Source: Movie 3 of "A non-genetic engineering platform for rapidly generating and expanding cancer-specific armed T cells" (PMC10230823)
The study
The authors culture human blood mononuclear cells with IL-2 and bispecific antibodies that bind CD3 on T cells and PSMA, a prostate cancer surface antigen. The resulting T cells carry the antibody on their surface ("armed"). Four antibody formats are tested and compared with T cells cultured with the usual anti-CD3 antibody OKT3.

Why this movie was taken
It is one of a set filming each type of T cell with a prostate cancer line. Here T cells armed with the scFv-Fab format are co-cultured with LNCaP cells (human prostate cancer, PSMA-positive). Cancer cells were plated 24 h before T cells were added at two T cells per cancer cell. Single panel, transmitted-light greyscale, no fluorescent marker. Methods state one image every 5 min for 10 h; about 121 distinct frames fits this. No clock, scale bar or cell labels are seen in the supplied frames. The supplied first and last frames look identical, so the file may loop or repeat a frame.

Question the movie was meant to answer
How do the T cells move and behave around the cancer cells, and does the state of the cancer cells change over time?

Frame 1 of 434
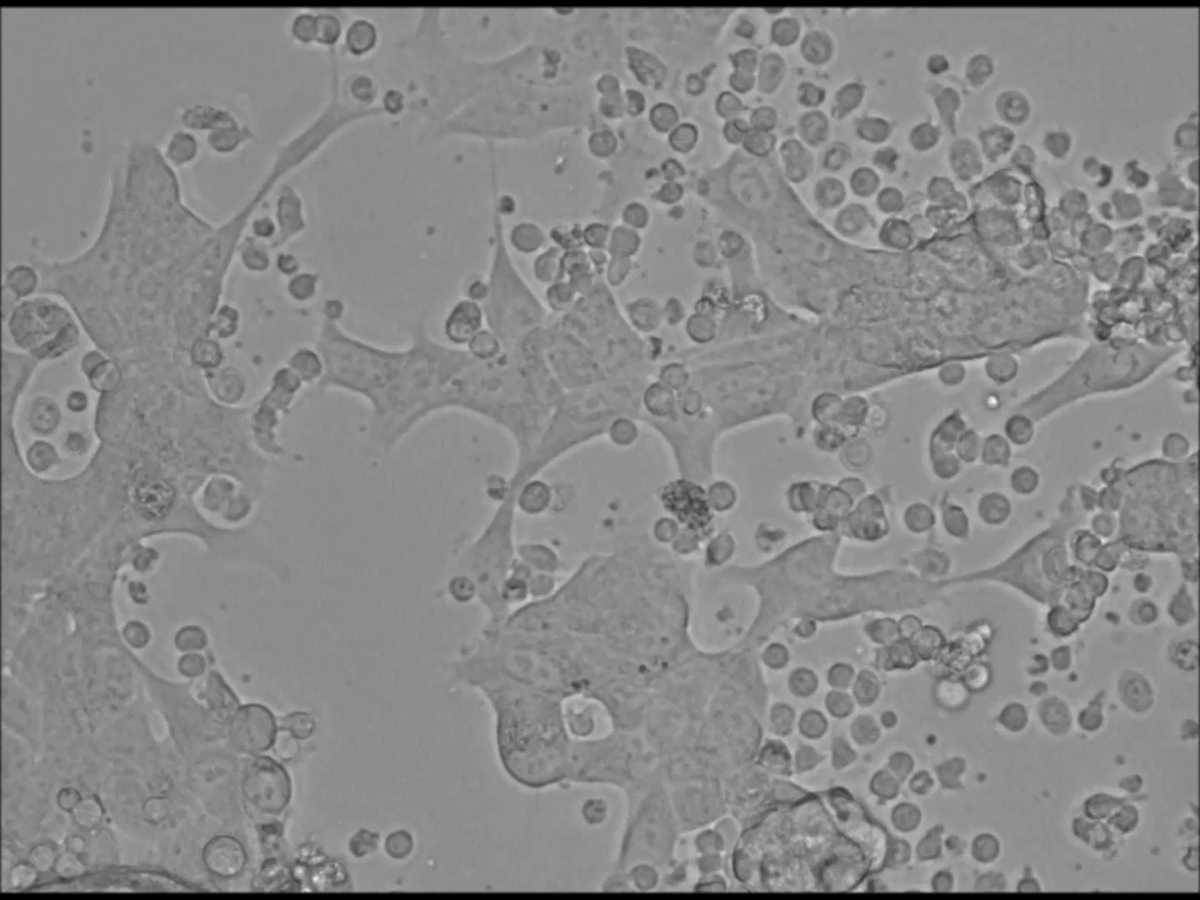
Two human cell populations share this dish: adherent LNCaP prostate cancer cells, which carry PSMA, and T cells carrying a scFv-Fab bispecific antibody. One arm of the antibody holds CD3 on the T cell and the other can grip PSMA, so contact should cluster CD3 and trigger the T cell whatever its own receptor recognises. In other systems, such contacts mature into synapses where perforin and granzymes are released, and the target rounds, blebs or swells over minutes to hours. The experiment asks whether these T cells search, dock and kill.

With no label, I infer identity from size and shape. Most LNCaP cells are still well attached, spread into thin, joined sheets with tapering processes that bridge cell-free gaps. The small T cells are mostly round, but some are elongated or teardrop-shaped, suggesting polarised, crawling cells. They are unevenly spread, with loose groups beside the cancer cells and clusters along their edges; clustering can reflect activation or shared targets.

Damage may already be present: a dark granular body sits at the tip of one LNCaP process, clumps of granular material lie among T cells, and swollen, rounded bodies line some sheets. One frame cannot show whether T cells caused this or whether it preceded them.

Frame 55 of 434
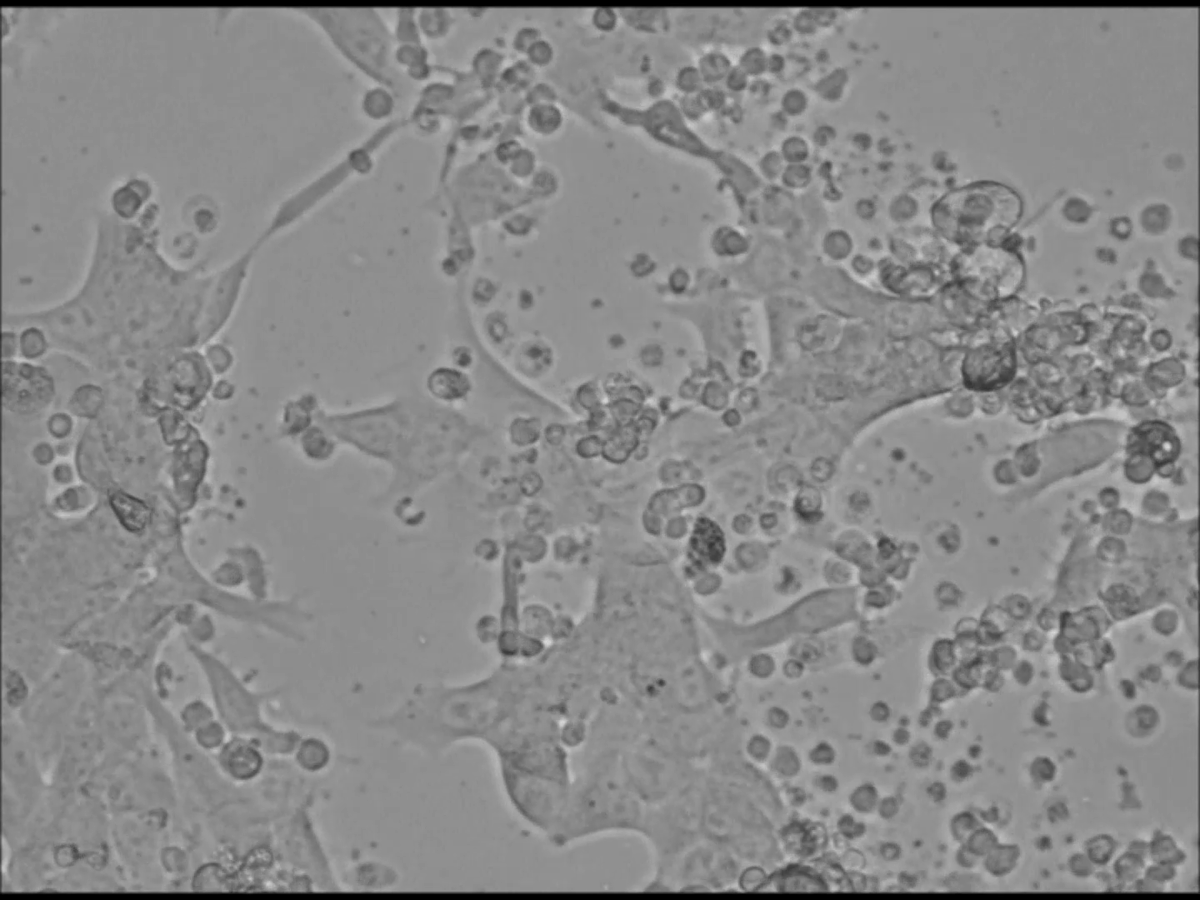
The T cells are now gathering on their targets, and at least one LNCaP cell has already been lost, over roughly 75 min if the movie spans 10 h. Within about 15 min a T cell group docks on the end of a spread LNCaP cell beside the lower sheet. Over the next 15 min that cell thins to a pale, granular ghost left flat on the dish, while the LNCaP cell next to it stays dense and spread. Losing contents without rounding fits membrane rupture, probably after perforin attack, though granule release cannot be seen here.

Elsewhere a loose group on the central sheet tightens into a compact rosette, and more clusters build along the LNCaP edges. The bispecific antibody's PSMA arm probably stabilises these contacts, though T cell–T cell adhesion would look similar. Where the T cell mass meets the large sheet, rounded bodies appear and clear blisters swell, fitting failed membrane or volume control. Near the top, a spread cell narrows sharply late in the interval.

The dark granular body hardly changes as its process withdraws, suggesting it was already dying or dead. Other LNCaP cells remain spread, and one sheet nearly closes an internal gap.

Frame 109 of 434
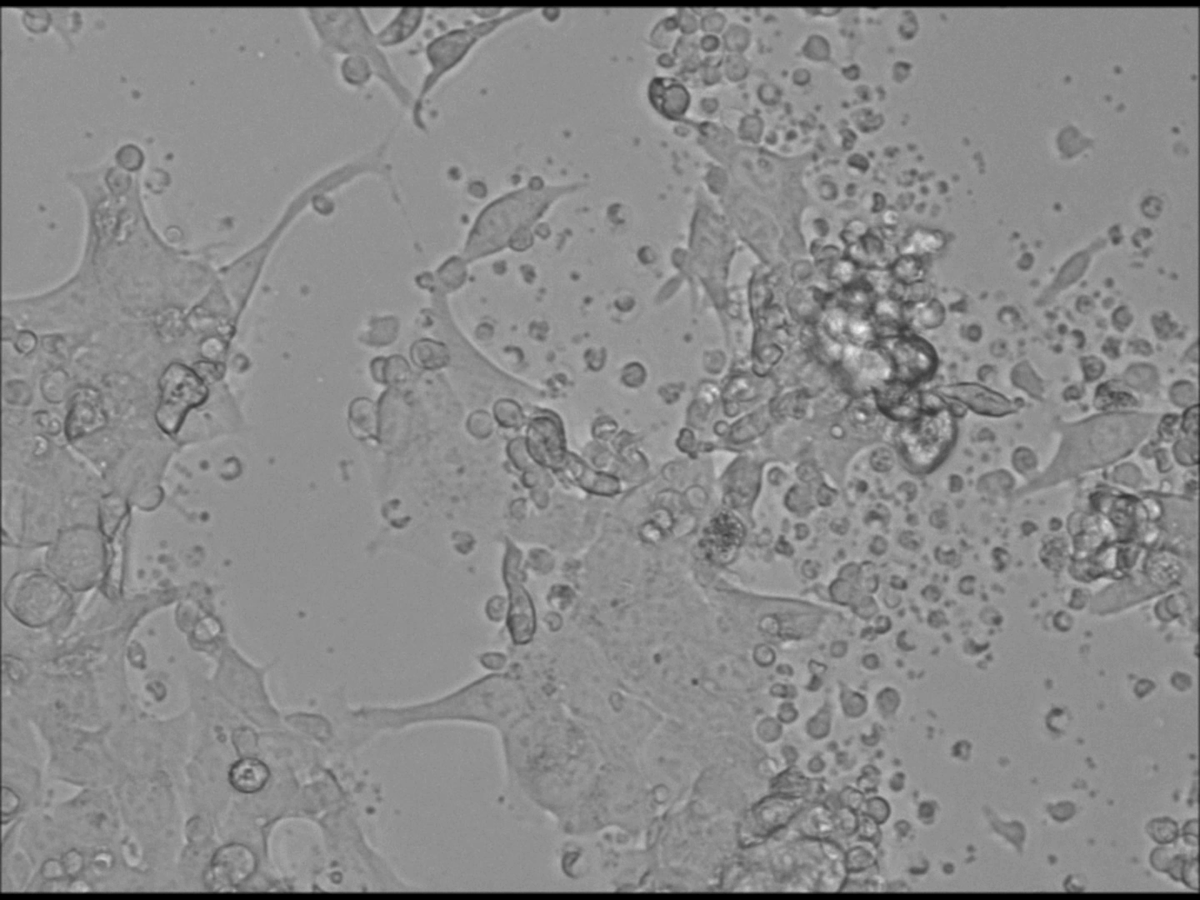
The armed T cells now seem to be pulling one target site into a dense, layered aggregate, and LNCaP cells away from it are failing too. The clear blisters by the largest T cell mass brighten, then lose their outlines early in this interval. The mass packs into a heap that rises out of focus as the LNCaP sheet beneath retracts and frays into separate spindle cells. Probably the blistered cells ruptured or were buried while neighbours lost adhesion; T cell–T cell adhesion would help compact the heap. A second cluster tightens more slowly on a sheet edge.

The free end of the central sheet, with a few small cells at its tip, draws in early and fades to a faint, flat film in which a nucleus still shows. Only a few cells touch it, so damage may not need crowding. Near the top, the narrowed LNCaP cell gathers into a ball on a thin stalk and stays that way, supporting injury rather than a passing shape change. The central rosette loosens around dark, elongated bodies, and new pale balloons swell on the far sheet.

A spindle LNCaP cell near the heap stays spread, and the lower sheet closes a gap. Small dark bodies multiply among the T cells, possibly debris or dying cells.

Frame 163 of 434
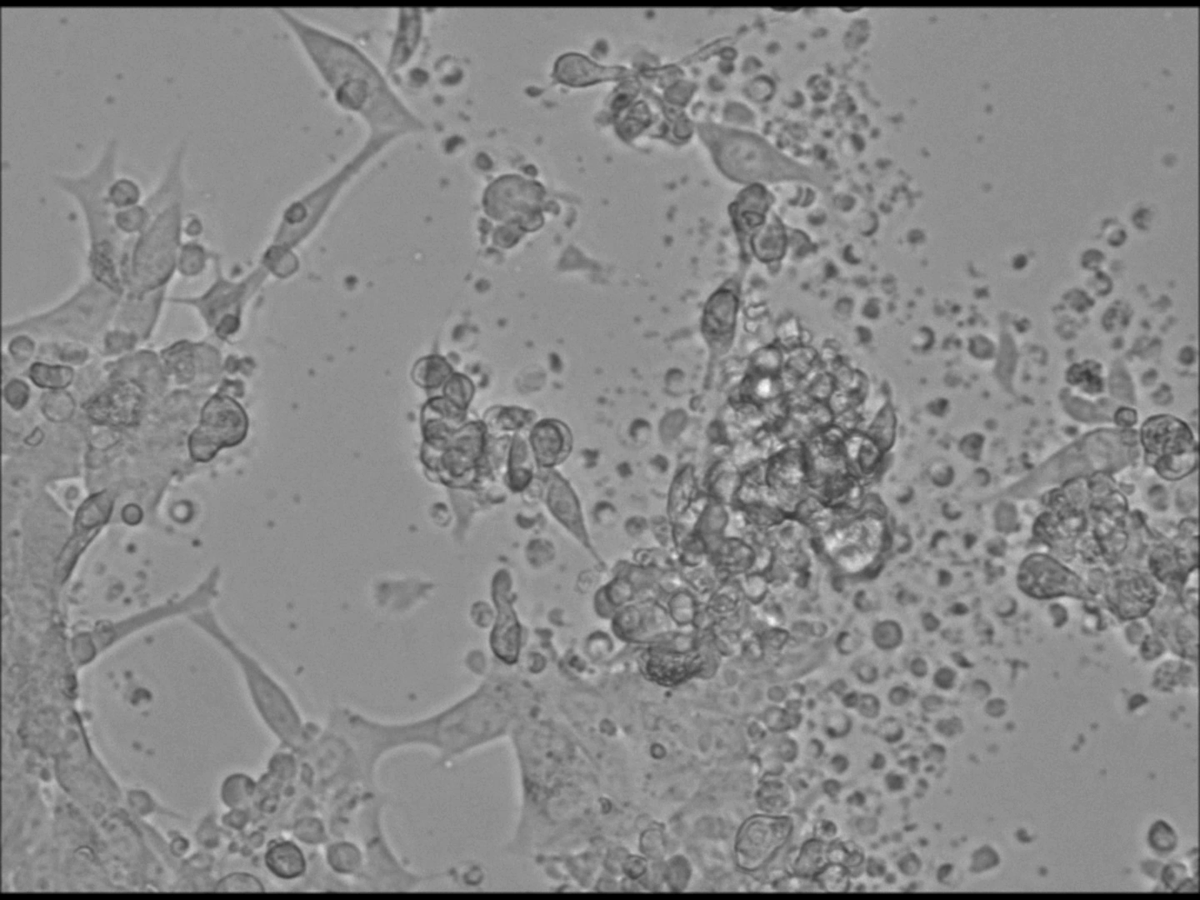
The LNCaP layer is now failing at several sites. Over about 75 min, pale balloons swell along the thinned end of the central sheet, and the rest of the sheet draws in and collapses into a tight knot with its attached T cells. Late in the interval, a spindle LNCaP cell nearby, spread until then, rounds within one or two acquisitions into a ball studded with small cells. That sequence fits T cell-delivered injury, although contractile retraction after lost adhesion could also contribute.

The large heap shifts toward the lower sheet and joins a new aggregate along its receding margin. The dark granular body travels with that margin, probably carried passively as linked cells contract. One clear blister stays intact at the heap's edge throughout, which weakens my rupture suggestion, at least for that cell. On the far sheet, two pale balloons vanish within about 5 min early on, fresh ones swell and are lost later, and the sheet frays into separate cells, so swelling recurs there rather than ending.

Resistance remains: the spindle cell by the second cluster stays spread, and the lower sheet's process gains contact with neighbouring cells.

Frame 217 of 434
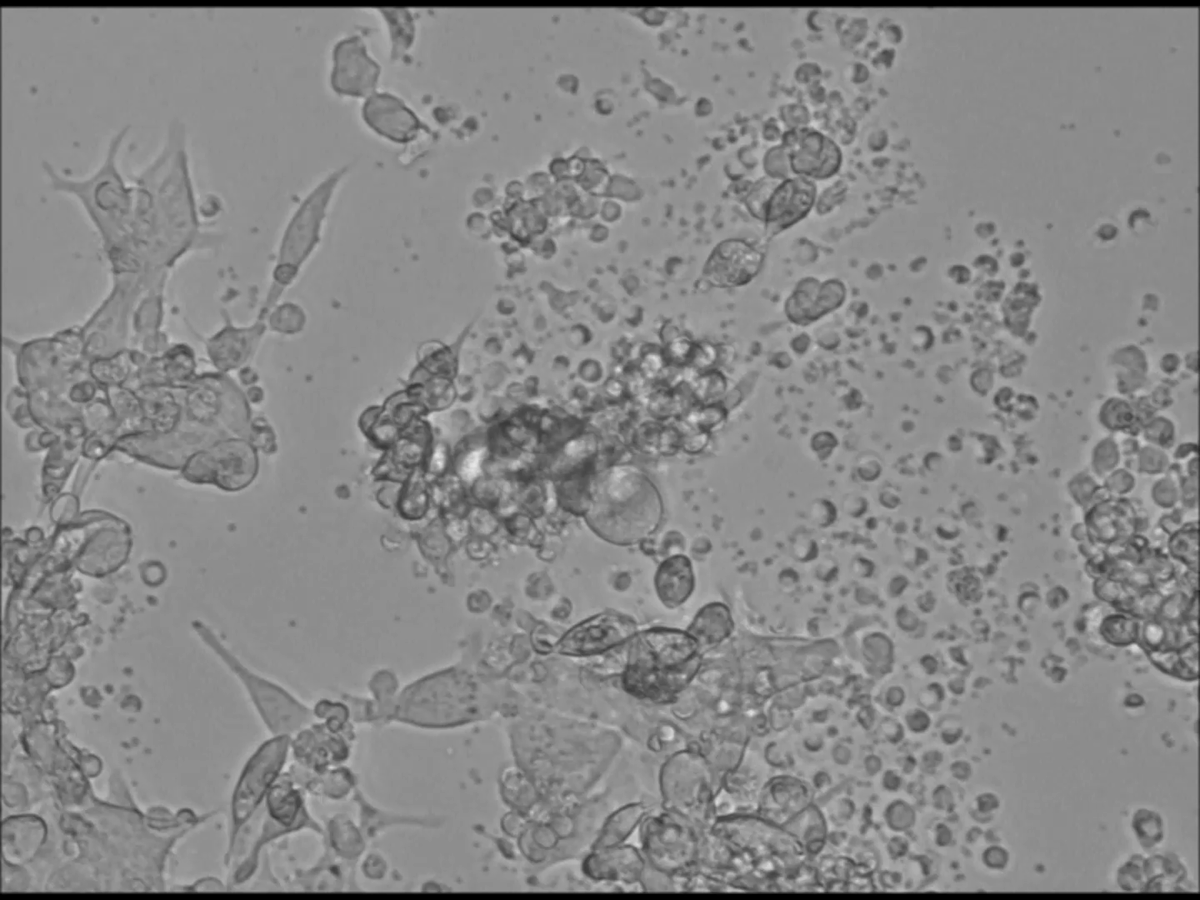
The LNCaP layer keeps losing its grip, and the T cell heap proves to be a poorly anchored mass. It holds its place for most of the interval, then within about 10 min breaks from the lower sheet and swings onto the central knot. That is too abrupt for gradual crowding by crawling T cells; more likely, weakened attachments gave way under tension or fluid movement. The dark granular body stays on the sheet's margin, and a large, smooth-walled balloon remains on the heap, fitting a swollen LNCaP cell.

A spread cell above the heap's original site rounds early, and the spindle by the second cluster, which I called resistant, is no longer visibly spread. The left sheet retracts into bulging lobes.

Not all rounding means killing: near the top, a spread LNCaP cell rounds, stays a smooth sphere for roughly 25 min, then cleaves within one 5-min step into two bodies of similar size, which change outline as they separate. A furrow between matched halves makes mitosis much the best reading, although chromosomes are not resolved. A small round cell, probably a T cell, sits on the parent before and through its rounding and touches one daughter afterwards, so contact alone has not stopped division.

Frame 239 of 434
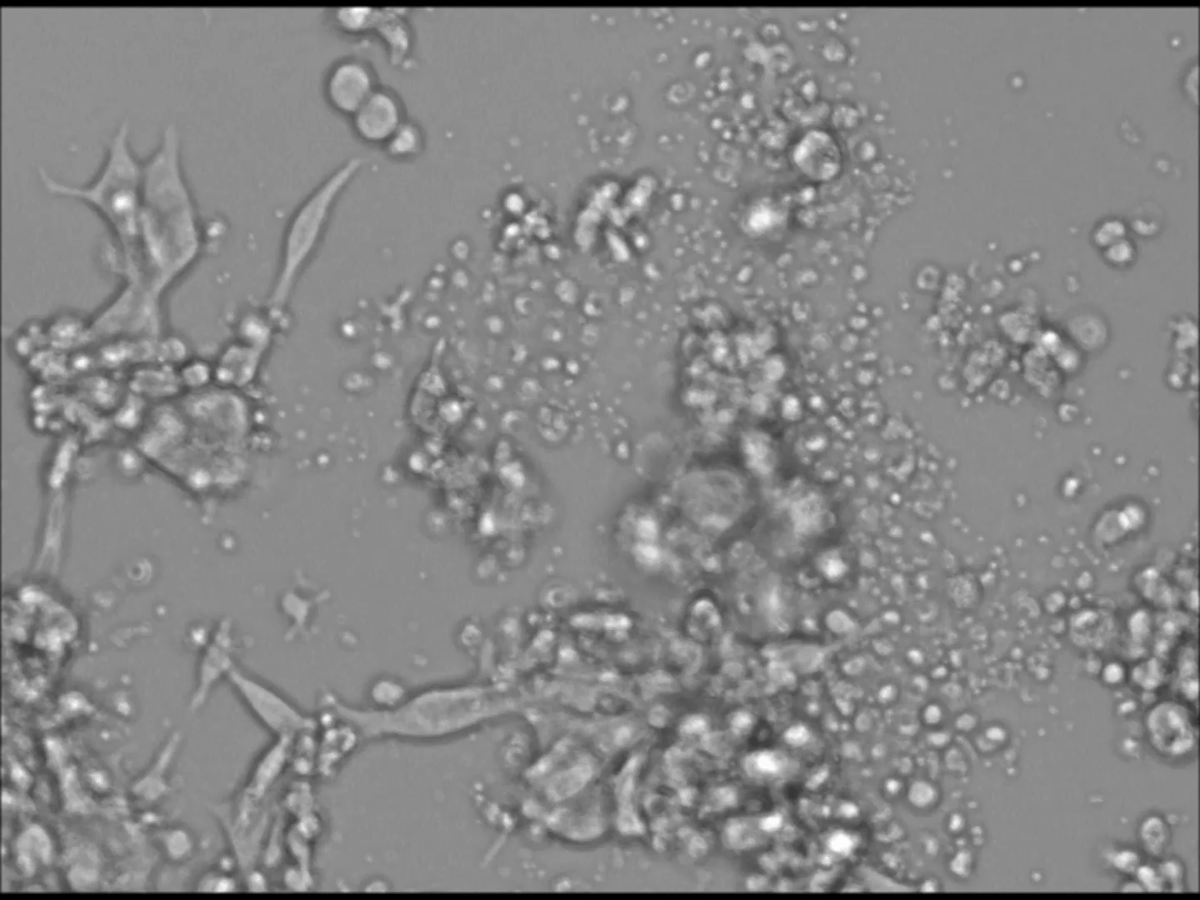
The T cell heap has only weak hold on the central knot. Over roughly 30 min it stays attached at first, then tears away within minutes, leaving some small cells on the knot and carrying the swollen balloon toward the lower sheet. T cell adhesion and target binding probably hold the heap together, while contractile tension or fluid drag moves it. The balloon's wall survives the swing, further weakening my earlier rupture idea. A dark oval cell below the heap is taken up against it.

Near the top, an LNCaP cell tethered to its neighbours draws in its link and becomes a sphere early, without spreading again. The left sheet's bulging lobes compact late under more small cells, and a second T cell aggregate presses up into the lower sheet.

Two spindle cells stay spread. The final brightening is largely a field-wide focus change, so it cannot be read as sudden death.

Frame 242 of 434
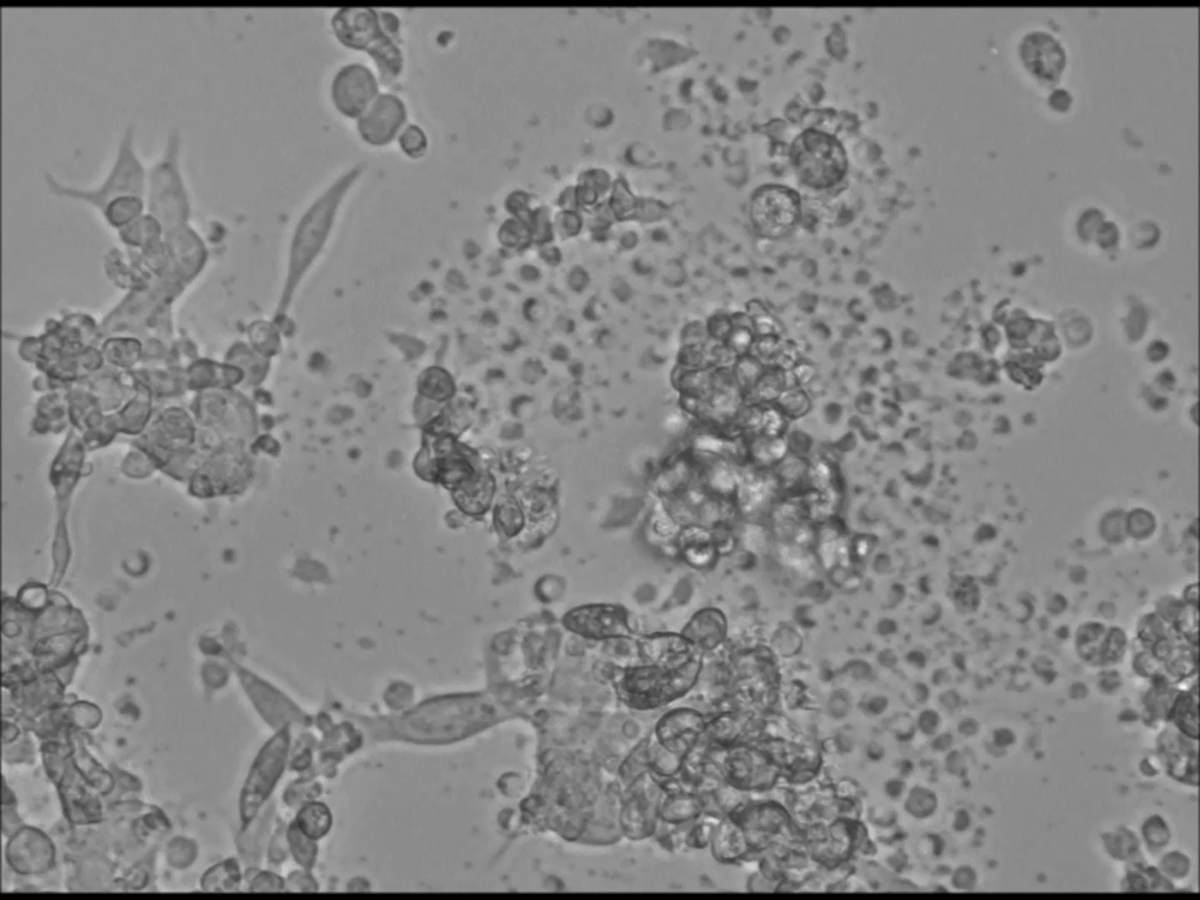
No new wave of killing can be read from this step, because the focal plane shifts sharply in only about 5 min, a single acquisition. The refocus redraws every cell at once, and the bright T cells and debris of the previous frame turn dark, which confirms that brightening was not death.

The sharper view does show the system's state. Packed cells in the heap and lower aggregate keep distinct, smooth outlines, so many still look intact. On the lower sheet, one cell has dark granular cytoplasm pushed against a clear compartment, fitting swelling or membrane blistering, while a granular body without a clean border beside the central knot is probably a dying cell or its remains. My single swollen balloon on the heap is now less certain, since its place looks like a mass of several cells.

The left spindle and the lower sheet's long process stay spread. A round granular cell appears at the upper right, perhaps drifting in. The two probable daughter cells near the top are smooth and round about 40 min after they divided, with a small cell, probably a T cell, still pressed against one. They have not respread, as daughters usually would, so they may be poorly attached or already injured.

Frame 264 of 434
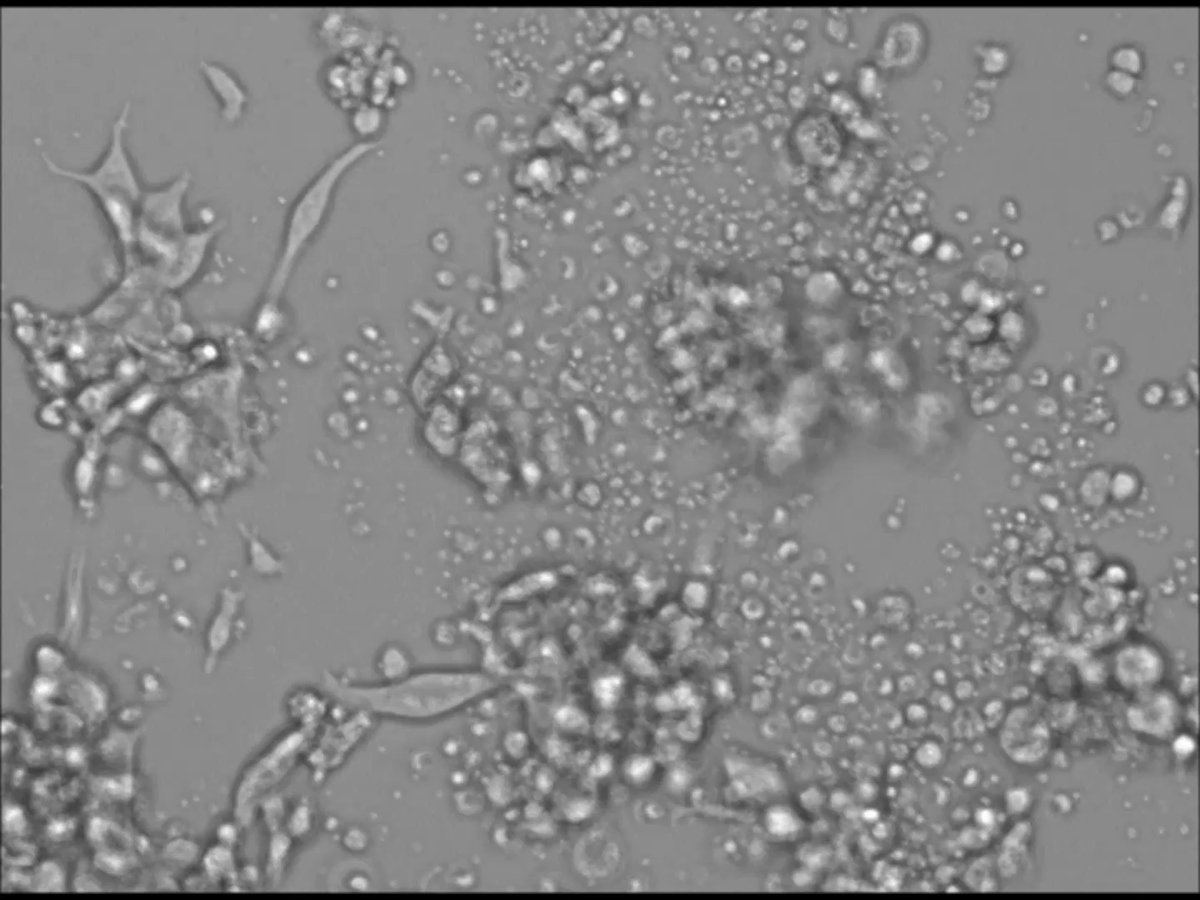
The lower LNCaP sheet is now collapsing into a ball with its T cells. Over about 30 min, its broad adherent base first persists, then draws inward beneath the packed cells. Late on, the rounded mass pulls away from the aggregate below, leaving a gap. Lost adhesion and contraction of linked cells probably drive this, with T cell injury a likely trigger, although contact alone cannot prove it.

The first heap drifts away from this sheet and further out of focus, fitting a poorly anchored mass. Another aggregate swings in from the right edge within minutes, carrying rounded, granular cells, some probably swollen.

Near the top, the two daughter cells break up one after the other. The one touched by the small cell gives way within a 5-min step to a cluster of blebs and small bodies, while its partner stays a smooth sphere; about 10 min later the partner breaks up in the same way. Pieces smaller than a T cell fit apoptotic fragmentation, probably after a T cell hit passed from one daughter to the next, though the delivery is not seen.

The left spindle, the lower sheet's long process, now a lens-shaped cell joined to the balled mass, and several angular cells on the left sheet stay spread, so killing remains incomplete. The renewed brightening is again focus.

